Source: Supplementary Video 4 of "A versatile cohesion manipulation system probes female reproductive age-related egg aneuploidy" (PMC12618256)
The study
The authors engineered knockin mice in which the meiotic cohesin REC8, a protein that holds chromosomes together, carries a C-terminal FKBP12-F36V-mClover3 tag, so that it can be seen and degraded on demand in living oocytes, and use them to study egg aneuploidy.

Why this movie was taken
It belongs to the tests of the tag itself, and its companion is a wild-type oocyte (Supplementary Video 3). One knockin oocyte, cultured in vitro, is filmed; no degradation treatment is mentioned. Microtubules (grey) are labelled with mNeonGreen-MAP4-MTBD, chromosomes (magenta) with H2B-mScarlet. Single panel. Confocal time-lapse; the methods give stacks of about 40 µm with sections 1.5 µm apart, every 6 min. Whether the frames are projections is not stated. The printed clock runs from 0.0 to 14.8 h; what event time zero marks is not stated. Scale bar 10 µm.

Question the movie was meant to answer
How do the spindle and chromosomes behave over time during meiosis I in an oocyte carrying tagged REC8, and when does each change happen?

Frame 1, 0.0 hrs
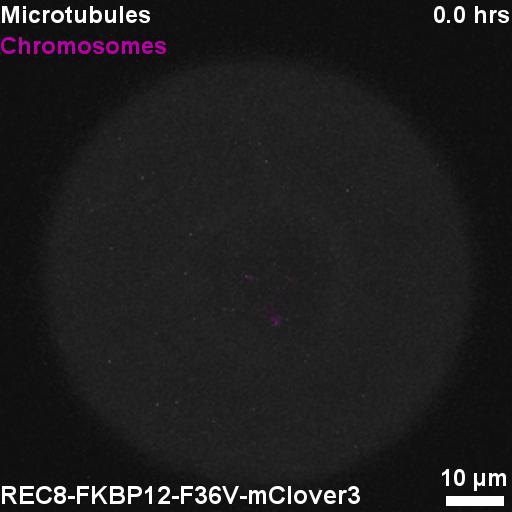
This is a fully grown mouse oocyte, about 73 µm across, a cell that waits in prophase I with its homologous chromosomes already recombined and paired as 20 bivalents. REC8 cohesin, loaded before birth, holds sister chromatids together along their arms and so keeps homologues joined beyond their crossovers. When meiosis resumes, the nuclear envelope breaks down and microtubules assemble around the chromosomes without centrioles, forming a spindle that becomes bipolar and moves to the cortex. Separase then cuts arm REC8 so homologues part, while protected centromeric REC8 keeps sisters paired for meiosis II. Here all REC8 presumably carries the degron–mClover3 tag, so the movie asks whether tagged cohesin still supports this sequence on time.

The oocyte has not built a spindle: MAP4-MTBD is spread through the cytoplasm, with only scattered tiny puncta that are probably noise. A slightly darker central area, roughly 20 µm wide with a faintly brighter rim, contains a few weak H2B patches, which fits a nucleus that largely excludes the microtubule probe. The oocyte is therefore probably still at the germinal vesicle stage, with its envelope intact. The weak H2B signal may reflect early reporter expression or chromatin lying partly out of focus, so individual bivalents cannot be counted.

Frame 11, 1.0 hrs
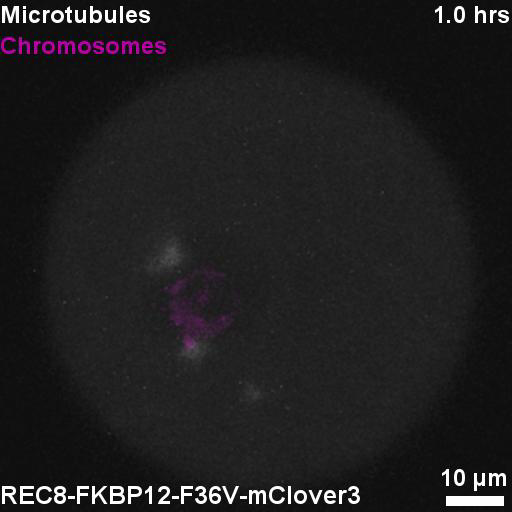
The oocyte is resuming meiosis, and its microtubule organising centres have begun nucleating microtubules at the edge of the nucleus, though no spindle exists yet. MAP4-MTBD first gathers into one distinct focus at the nuclear margin by 0.6 h. By 1.0 h there are three foci: the largest about 5 µm across, one touching the chromosomes, and a fainter one more than 10 µm out in the cytoplasm. In mouse oocytes, rising CDK1 activity remodels these acentriolar centres, and dynein later gathers them at the chromosomes.

H2B strengthens from isolated patches into a lumpy shell about 12 µm across, probably chromosomes condensing around the nucleolus, although reporter accumulation or a better focal plane could contribute. A darker area about 17 µm wide still surrounds and adjoins this shell at 1.0 h and excludes MAP4-MTBD at least as strongly as at the start, so the nuclear envelope is probably still largely intact. From about 0.3 h the chromatin shifts to about 12 µm off-centre, and the dark nuclear area drifts the same way, so the nucleus itself is probably moving; the force responsible, or rolling of the oocyte, cannot be resolved.

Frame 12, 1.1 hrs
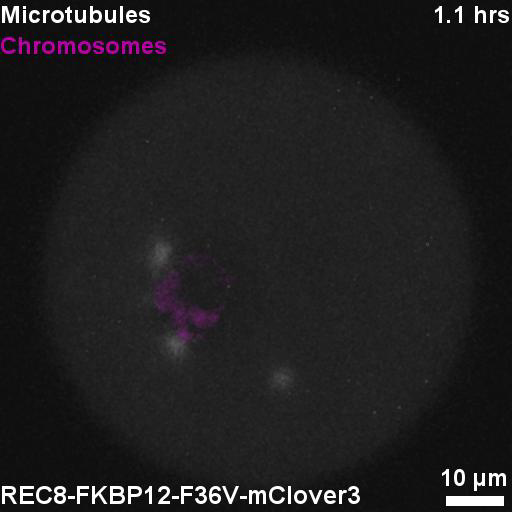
Over these six minutes the oocyte is at the end of prophase, on the verge of envelope breakdown, with chromosomes condensing and microtubule organising centres still separate, so there is no spindle axis yet. An area about 17 µm wide around and beside the chromatin still excludes MAP4-MTBD as strongly as at 1.0 h, so most of the nucleus is probably still closed. H2B resolves from a diffuse shell into thicker clumps along the side nearest two of the microtubule foci. Only a faint arc remains opposite, around a clearer hollow about 10 µm wide that probably marks the nucleolus. Condensin-driven compaction would make such clumps. Early microtubule contacts may also be drawing chromatin toward the foci, but a small focal shift could produce the same lopsidedness.

MAP4-MTBD brightens at all three foci, and a fourth, faint one appears beside the chromatin between the two nearest. The one against the chromatin keeps its contact with a bright H2B clump, and the largest looks more compact. The outlying focus lies about 5 µm from its previous position, somewhat farther from the chromosomes, if it is the same one. The organising centres are therefore mobile, but not yet visibly converging.

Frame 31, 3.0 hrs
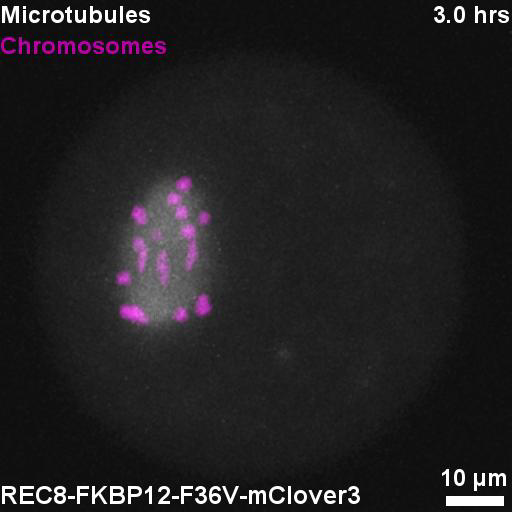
The oocyte has built an acentriolar, elongated prometaphase spindle, but its chromosomes are not aligned and its poles are not yet certain. Nuclear exclusion of MAP4-MTBD shrinks by 1.2 h and is gone by 1.3 h, placing envelope breakdown at about 1.1–1.3 h, and by 1.4 h the chromatin around the hollow has collapsed into one compact mass. By 1.5–1.7 h microtubules envelop the chromosomes, probably through Ran-GTP-dependent nucleation plus the nearby organising centres. These lose their separate identity by 2.0–2.4 h as the array elongates, probably through kinesin-5 sliding, to about 30 µm at 2.7 h, then shortens to about 26 × 15 µm at 3.0 h. The outlying organising centre fades without joining.

The chromosomes resolve from clumps into individual bodies spread along the array, many near its ends and around its edge. A few mid-spindle bodies have stretched along the long axis since 2.4 h, probably bivalents pulled from both poles, which would require tagged REC8 to hold their arms. About 15–17 bodies are distinguishable, giving no sign of widespread premature homologue separation, though overlap limits the count. The chromatin, about 20 µm off-centre at 1.5 h, has moved back to about 14 µm.

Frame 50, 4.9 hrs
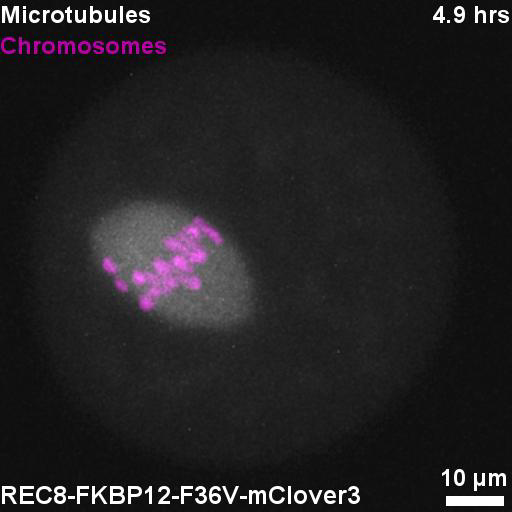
The oocyte has turned a loosely organised prometaphase spindle into a clear bipolar one and gathered most of its chromosomes at the equator. The microtubule mass first rounds to about 20 µm by 3.6 h, with many chromosomes around its edge, resembling the prometaphase belt known in mouse oocytes. By 4.0 h a chromosome band crosses it, and the spindle then lengthens perpendicular to that band, to about 32 × 19 µm at 4.9 h, roughly 60–70° from its long axis at 3.0 h. Elongation from a ball, driven by KIF11 sliding antiparallel microtubules, is how such spindles become bipolar and stretch bivalents into biorientation in other work (PMC12457643).

Chromokinesins and CENP-E probably help congression, while bipolar tension acts on bivalents held by tagged REC8. Alignment is incomplete. A small, faint body stands about 8 µm off the band toward the inner pole at 4.5–4.6 h and has rejoined by 4.7 h. At 4.9 h two bodies sit 5–9 µm from the plate at the spindle's peripheral edge, after leaving the end of the plate since 4.6 h. They could be reorienting bivalents or separated homologues. The spindle has not migrated outward: its centre lies about 12 µm from the cell centre, slightly nearer than at 3.0 h, with one pole about 10 µm from the cortex.

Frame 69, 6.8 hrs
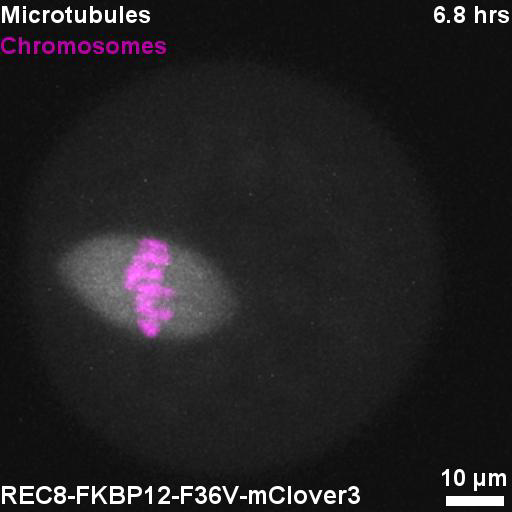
The oocyte has brought its last stray chromosomes to the equator and reached a metaphase I-like state, roughly 5.5 h after envelope breakdown. The two strays rejoin the plate's edge by 5.4–5.5 h, while from 5.2 to 5.8 h two other bodies stand apart at the opposite end of the plate. Around 6.0–6.3 h bodies project about 5 µm off both faces, one toward the peripheral pole and two toward the inner pole; they could be new excursions or ones previously hidden by overlap. Several bodies across the plate are visibly stretched along the spindle axis at 5.9 h, as bioriented bivalents under tension would be. By 6.8 h H2B forms one compact plate about 18 µm across with no outliers.

Aurora B/C kinases probably release faulty kinetochore attachments until bivalents biorient. The strays' recovery favours reorienting bivalents over separated homologues, so tagged REC8 is probably still holding pairs together, though overlap hides individual ones.

The spindle stays about 32 µm long but tapers more at its ends. It swings by about 20° and settles about 14° from where it was, and its leading pole moves from about 10 to 6 µm from the cortex. The surrounding cytoplasm turns no more than about 5°, so this is probably early actin-driven migration and not rotation of the whole oocyte in the image plane. Homologues have not begun separating.

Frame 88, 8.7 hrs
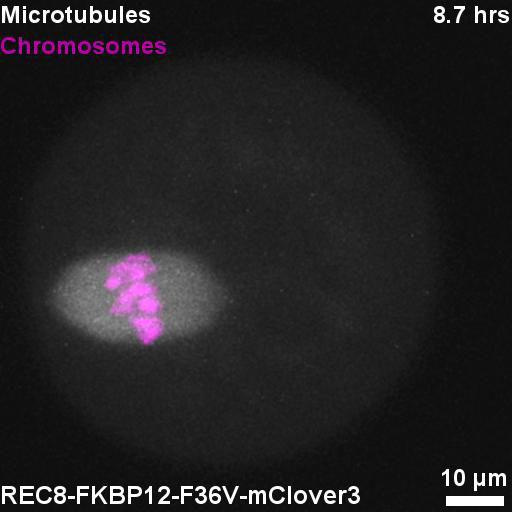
The oocyte remains in meiosis I about 7.5 h after envelope breakdown, still adjusting its chromosomes and not separating them. The compact alignment at 6.8 h was therefore transient. From 7.1 h the plate loosens and several bodies bulge toward the peripheral pole, with one slender body reaching toward the inner pole at 7.5–7.6 h. At 7.8–8.1 h one small, faint body stands about 7–8 µm from the plate; by 8.4 h it is no longer separate, and by 8.7 h H2B again forms one irregular band.

Bivalents probably still lose and remake kinetochore attachments, and the spindle checkpoint would then restrain APC/C and separase. The lone body could be a reorienting bivalent or a separated homologue; its faintness may mean it lay partly out of focus. Without two departing chromosome sets, most tagged REC8 linkages probably hold.

The spindle stays about 31 µm long. It swings roughly 20–25° by 7.8 h, then about 5° back, while the cytoplasm around it does not turn measurably, so the spindle itself is moving; tilt could also expose hidden bodies. Its leading pole is about 4 µm from the cortex from 7.8 h on, so migration has nearly paused.

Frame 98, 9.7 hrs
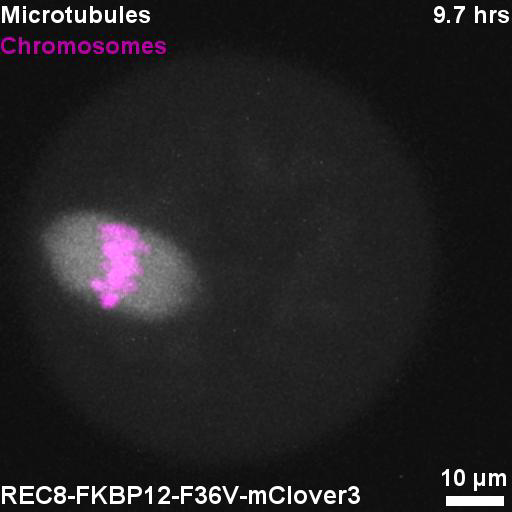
The oocyte is still in metaphase I, about 8.5 h after envelope breakdown, holding its bivalents near the equator without separating homologues. H2B forms a compact plate at 8.9 h, after which single bodies protrude and return: a slender extension reaches about 4 µm toward the inner pole at 9.0 h, and a body stands just off the plate's peripheral side at 9.5 h before merging with it by 9.7 h. These excursions are smaller than earlier ones and probably reflect chromosome oscillation or late attachment correction, though overlap and tilt could contribute. With no lasting split into two sets, most tagged REC8 linkages are probably intact.

The spindle, about 29 µm long, turns roughly 20° and its centre moves about 2 µm outward. Its leading pole does not come closer, staying about 4–5 µm from the cortex, because the spindle has shortened slightly and now points obliquely, about 25° off the cell's radius. Its ends look blunter, and the plate has not fully followed the turn, so it lies oblique to the axis. The cytoplasm turns the same way by only about 7°, so whole-oocyte rotation can explain just part of this, and slow actin-based positioning is a likelier cause of the rest.

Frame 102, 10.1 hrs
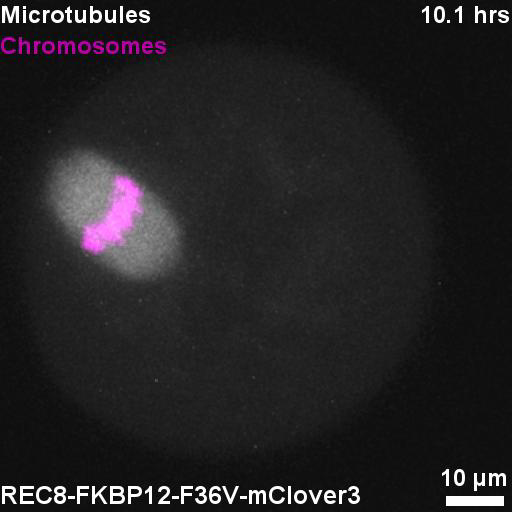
The oocyte is still in metaphase I, with a tighter chromosome plate and no homologue separation about 9 h after envelope breakdown. A body at the plate's edge stands slightly apart toward the peripheral pole at 9.8 h, rejoins by 9.9 h, and is absorbed as H2B narrows into a nearly continuous, slightly bent band by 10.1 h. This probably reflects one more bivalent settling into bioriented attachment, which favours intact tagged REC8 linkages and would help satisfy the spindle checkpoint. Earlier compact plates loosened again, however, so it does not prove that anaphase is near.

Spindle and plate turn together by roughly 20°, mostly after 9.9 h, and the spindle centre moves about 8 µm around the cell, also about 20°, while edging about 1 µm outward. Its leading pole stays about 4 µm from the cortex. The cytoplasm away from the spindle turns the same way but only about 10°, so rotation of the whole oocyte can account for about half of this movement; cortical actin or the streaming it drives could carry the spindle the rest of the way. Its apparent shortening to about 27 µm may be tilt.

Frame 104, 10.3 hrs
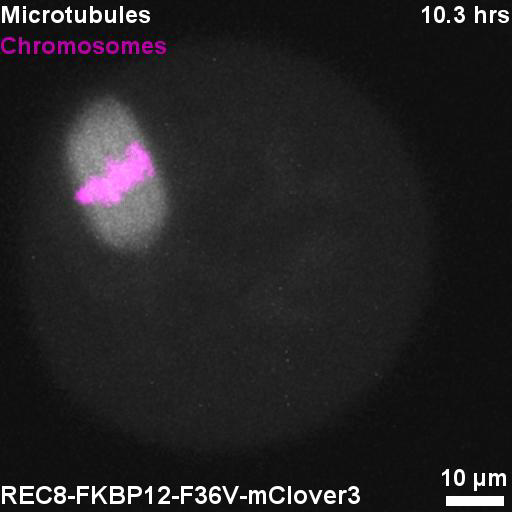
The oocyte remains in metaphase I about 9 h after envelope breakdown, with its chromosomes aligned while the spindle is still being reoriented. Over about 12 minutes the spindle moves about 7 µm around the cell, some 17° about the cell centre, while its axis and plate turn together by roughly 25–30°. Its angle to the cell's radius thereby grows from about 25° to 40°. The cytoplasm turns the same way by only about 8°, so whole-oocyte rotation accounts for a minor share: the spindle is both travelling relative to the cytoplasm and tilting relative to the cortex. It lies less pole-first and more sideways, one flank and pole within about 3 µm of the cell edge. Cortical actin flow or cytoplasmic streaming could push it this way, though out-of-plane rotation remains possible.

H2B stays a single band, with small bulges on both faces that make it slightly thicker by 10.3 h. No two sets diverge, so anaphase has not visibly begun, and tagged REC8 probably still links most homologues.

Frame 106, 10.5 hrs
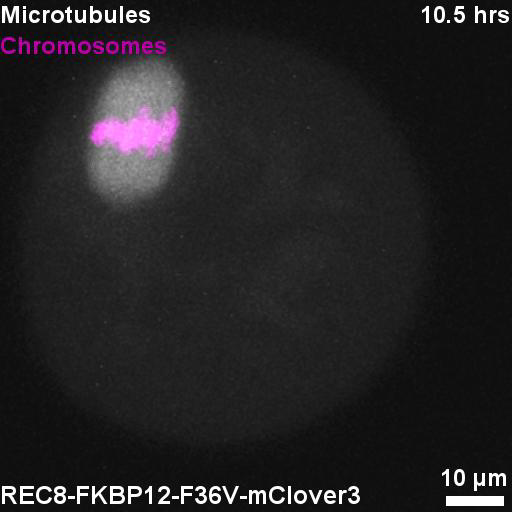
The oocyte is still in metaphase I, with its bivalents held at the equator and no homologue separation about 9 h after envelope breakdown. The spindle travels about 8 µm further around the cell, roughly 20° about the cell centre, while its axis and plate turn about 30° the same way. It also moves about 2 µm outward, bringing its leading pole to within about 2 µm of the cortex, and its angle to the cell's radius grows from about 40° to 53°. The cytoplasm turns only about 5°, so whole-oocyte rotation explains little of this: the spindle is being carried along the cortex and tilted, probably by cortical actin flow or streaming, unless rolling out of plane contributes.

H2B remains one continuous plate about 16 µm wide, but its inner end flares toward both poles while the cortical end stays narrow. Bivalents there may be stretched by opposing pulls or not quite aligned; tilt could also splay them. No gap divides the plate and the spindle keeps its length, about 27 µm, so tagged REC8 probably still resists that tension and anaphase has not visibly begun.

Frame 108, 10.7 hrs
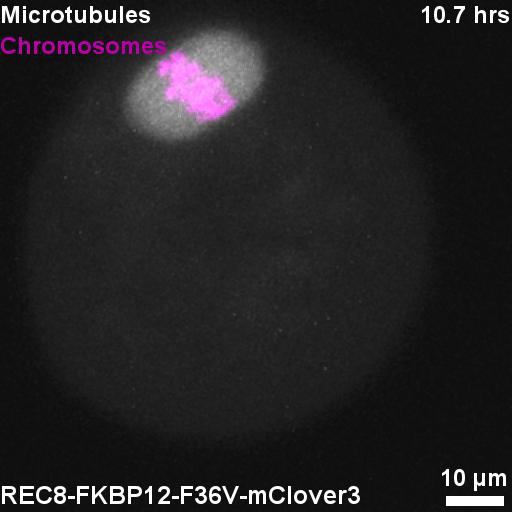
The oocyte is still in metaphase I, and its spindle is coming to lie more side-on against the cortex without separating homologues. Over 12 minutes the spindle travels about 13 µm around the cell, roughly 27° about the cell centre, while its axis and plate turn together by about 45°, leaving it about 73° off the cell's radius. It also moves about 2–3 µm outward, so one flank now nearly touches the cell edge. The cytoplasm turns the same way by only about 9°, so whole-oocyte rotation carries at most a third of the travel and cannot explain the extra turn or the outward shift. Cortical actin flow or cytoplasmic streaming could drive the rest, although rolling out of plane could mimic some of it.

H2B remains one undivided plate about 15–16 µm long. Its inner end stays broad but more compact, and small lobes project poleward nearer the cortex, probably bivalents under tension. Spindle length barely changes, at about 26 µm, so neither channel shows anaphase, and tagged REC8 probably still links homologues.

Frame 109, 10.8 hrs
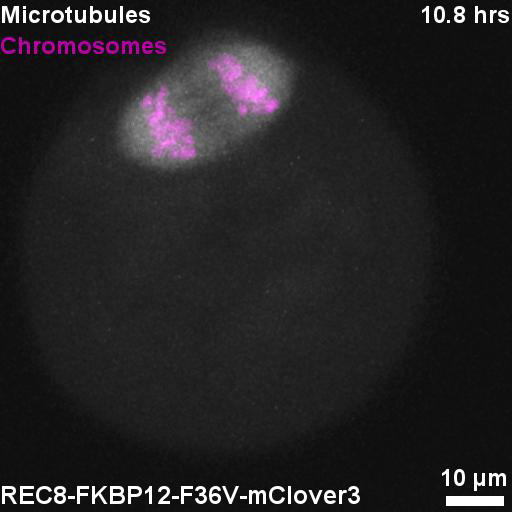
The oocyte has entered anaphase I: within one six-minute interval, about 9.5 h after envelope breakdown, the single plate has split into two chromosome sets about 15 µm apart. This abrupt, near-synchronous split is what APC/C-driven securin and cyclin B destruction would produce, freeing separase to cut arm REC8. It suggests that tagged REC8 held homologues until then and could be cleaved; sister cohesion cannot be judged.

Each set has moved roughly 4 µm closer to its pole as the spindle lengthened from about 26 to 33 µm, so kinetochore-fibre shortening and spindle elongation probably act together. The sets have similar area, with ragged edges but no isolated laggard or obvious bridge between them; equal chromosome numbers cannot be confirmed. MAP4-MTBD is weaker between them, suggesting sparser microtubules as the midzone lengthens.

The spindle still lies nearly side-on to the cortex, with no polar body visible, so it probably must turn one set outward for a strongly asymmetric division.

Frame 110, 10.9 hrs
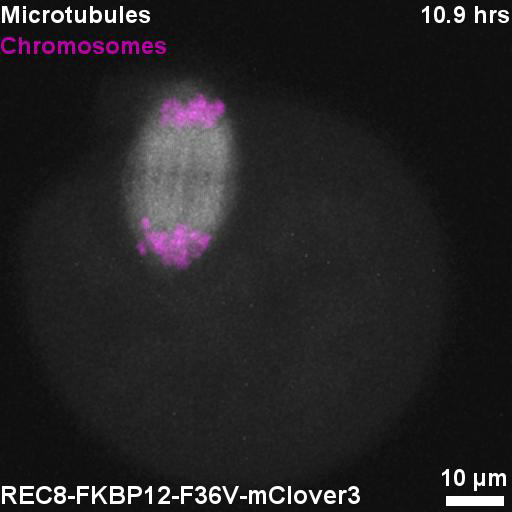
The oocyte is carrying its separated homologues to the poles and turning the spindle toward a pole-first position, so one chromosome set now faces outward. The sets move from about 15 to 23 µm apart in six minutes while the spindle stays near 33 µm, so this step looks mainly like anaphase A, with kinetochore fibres shortening. One small H2B body at the edge of the inner set trails it by about 2–3 µm, but no bridge is obvious.

The axis turns about 55° in the image if each set took the shortest path. Measured against the cell's radius the change is smaller, from about 70° to 35°, because the cell body also shifts, so the spindle is still oblique. The outer set now projects past the neighbouring cell contour, with faint haze beside it, suggesting an early polar-body bulge. In other mouse oocytes CDK1 inactivation at anaphase triggers formin-driven actin that pushes the spindle into the cortex and makes it protrude (PMC6168559), which probably operates here; rolling of the oocyte may contribute, and no furrow is clear.

MAP4-MTBD now fills the region between the sets, crossed by a faint darker line that may be antiparallel overlap excluding the probe. The sparse midzone I described last time was therefore transient or partly a focal effect.

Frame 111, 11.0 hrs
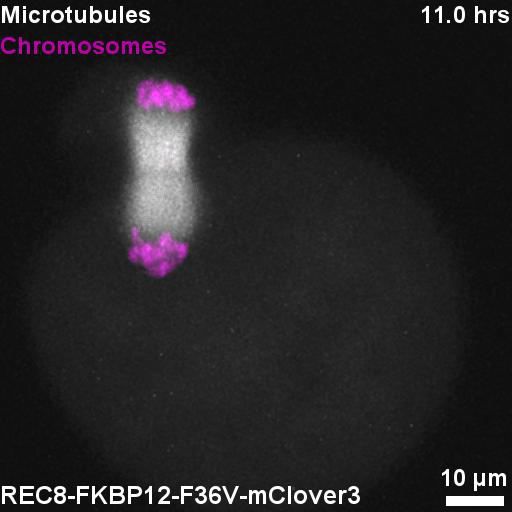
The oocyte is moving into late anaphase and has probably begun cytokinesis, squeezing the spindle midzone between the future polar body and the egg. The microtubule array narrows from about 18 to 9 µm at its waist, which lies near a notch in the cell outline where the outer set's faint, lopsided cytoplasmic bulge meets the main cell. This strengthens the polar-body reading and fits a contracting actomyosin ring, although no membrane marker shows the furrow itself.

The chromosome sets part from about 23 to 27 µm, more slowly than before, with little MAP4-MTBD beyond them. Midzone sliding (anaphase B) therefore probably now dominates over kinetochore-fibre shortening. MAP4-MTBD brightens, especially in the outer half, as microtubules are compacted into a tighter bundle, and a faint dark line persists at the waist, supporting antiparallel overlap.

The trailing body now joins the inner set as a short projection, so it was probably not a true laggard. No bridge is visible, as expected if tagged arm REC8 was cleaved efficiently.

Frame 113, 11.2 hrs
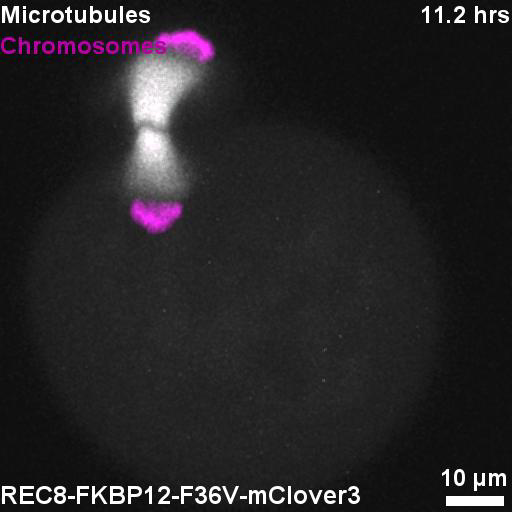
The oocyte is moving toward telophase I, with cytokinesis constricting the spindle midzone into a midbody-like bundle at the base of the forming polar body. The microtubule waist narrows from about 9 to 5 µm in 12 minutes and now lies about level with the main cell's outline. Actomyosin ring contraction would explain this, but no membrane marker shows whether the cytoplasm is still open.

MAP4-MTBD concentrates beside the waist, first in the outer half by 11.1 h and then in the inner half, while fading near the inner chromosomes; microtubules are probably being bundled centrally and lost poleward. The dark line sharpens, fitting dense overlap, perhaps PRC1-bound, that excludes the probe.

The sets part from about 27 to 30 µm, mostly by 11.1 h, so anaphase B is slowing. The inner set absorbs its projections into a smooth wedge and the outer set becomes a curved cap, consistent with chromosome clustering. No bridge or laggard is visible, further supporting efficient cleavage of tagged arm REC8.

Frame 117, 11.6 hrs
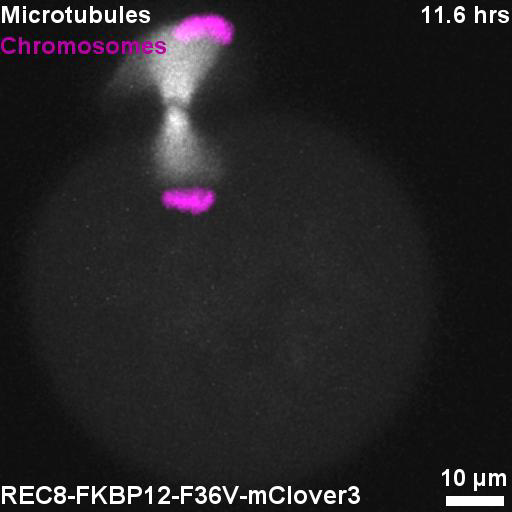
The oocyte has finished pulling its homologues apart and is now in telophase I, slowly tightening the bridge to the polar body. The chromosome sets stay about 30 µm apart over these 24 minutes, so anaphase B has stopped. The microtubule waist narrows only from about 5 to 3.5 µm, as expected when a contractile ring closes on a dense midbody. The dark line persists there, so its antiparallel overlap is probably stable; whether cytoplasm remains continuous cannot be judged.

MAP4-MTBD dims in both halves away from the waist. On the outer side it also spreads sideways as a faint fan, probably microtubules splaying or freed probe filling the polar body.

The inner set flattens from a wedge into a bar about 10 × 5 µm, through tighter clustering or a changed viewing angle. Both sets remain compact, with no sign of decondensation, consistent with oocytes skipping interphase before meiosis II. The division apparatus shifts about 6 µm around the cell; the cytoplasm turns the same way by only about 8°, enough for less than half of that, so the apparatus also moves along the cortex.

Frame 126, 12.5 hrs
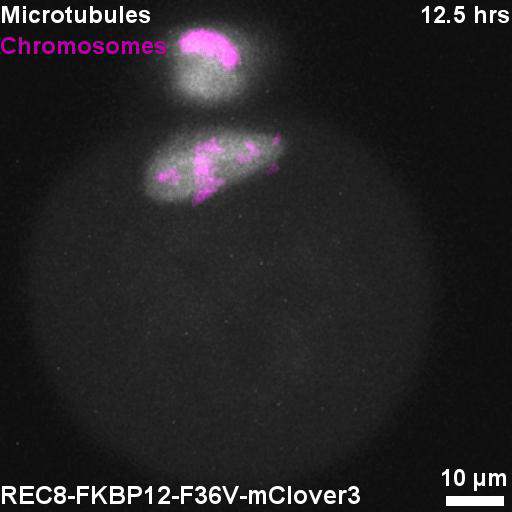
The oocyte has gone straight from meiosis I into meiosis II, dismantling the old midzone and building a new spindle around the chromosomes it kept. These loosen into lumps from 11.8 to 12.0 h while the midzone still stands. By 12.2 h microtubules invade them as the bridge thins to a strand about 1 µm wide, and by 12.4 h that strand has almost gone. MAP4-MTBD then fills an elongated array, about 25 × 11 µm at 12.5 h, lying nearly parallel to the cortex. CDK1 reactivation and Ran-GTP-driven nucleation probably underlie this. Loss of the strand shows microtubule disassembly, but not whether membrane abscission is complete.

H2B first scatters through the spindle, then partly gathers into a central band by 12.5 h, suggesting congression. Several bodies remain 7–13 µm toward either pole: unaligned sister pairs, or possibly separated chromatids. The band favours surviving centromeric tagged REC8, without proving it. The polar body's chromosomes stay clustered beside a rounded microtubule mass with no evident spindle.

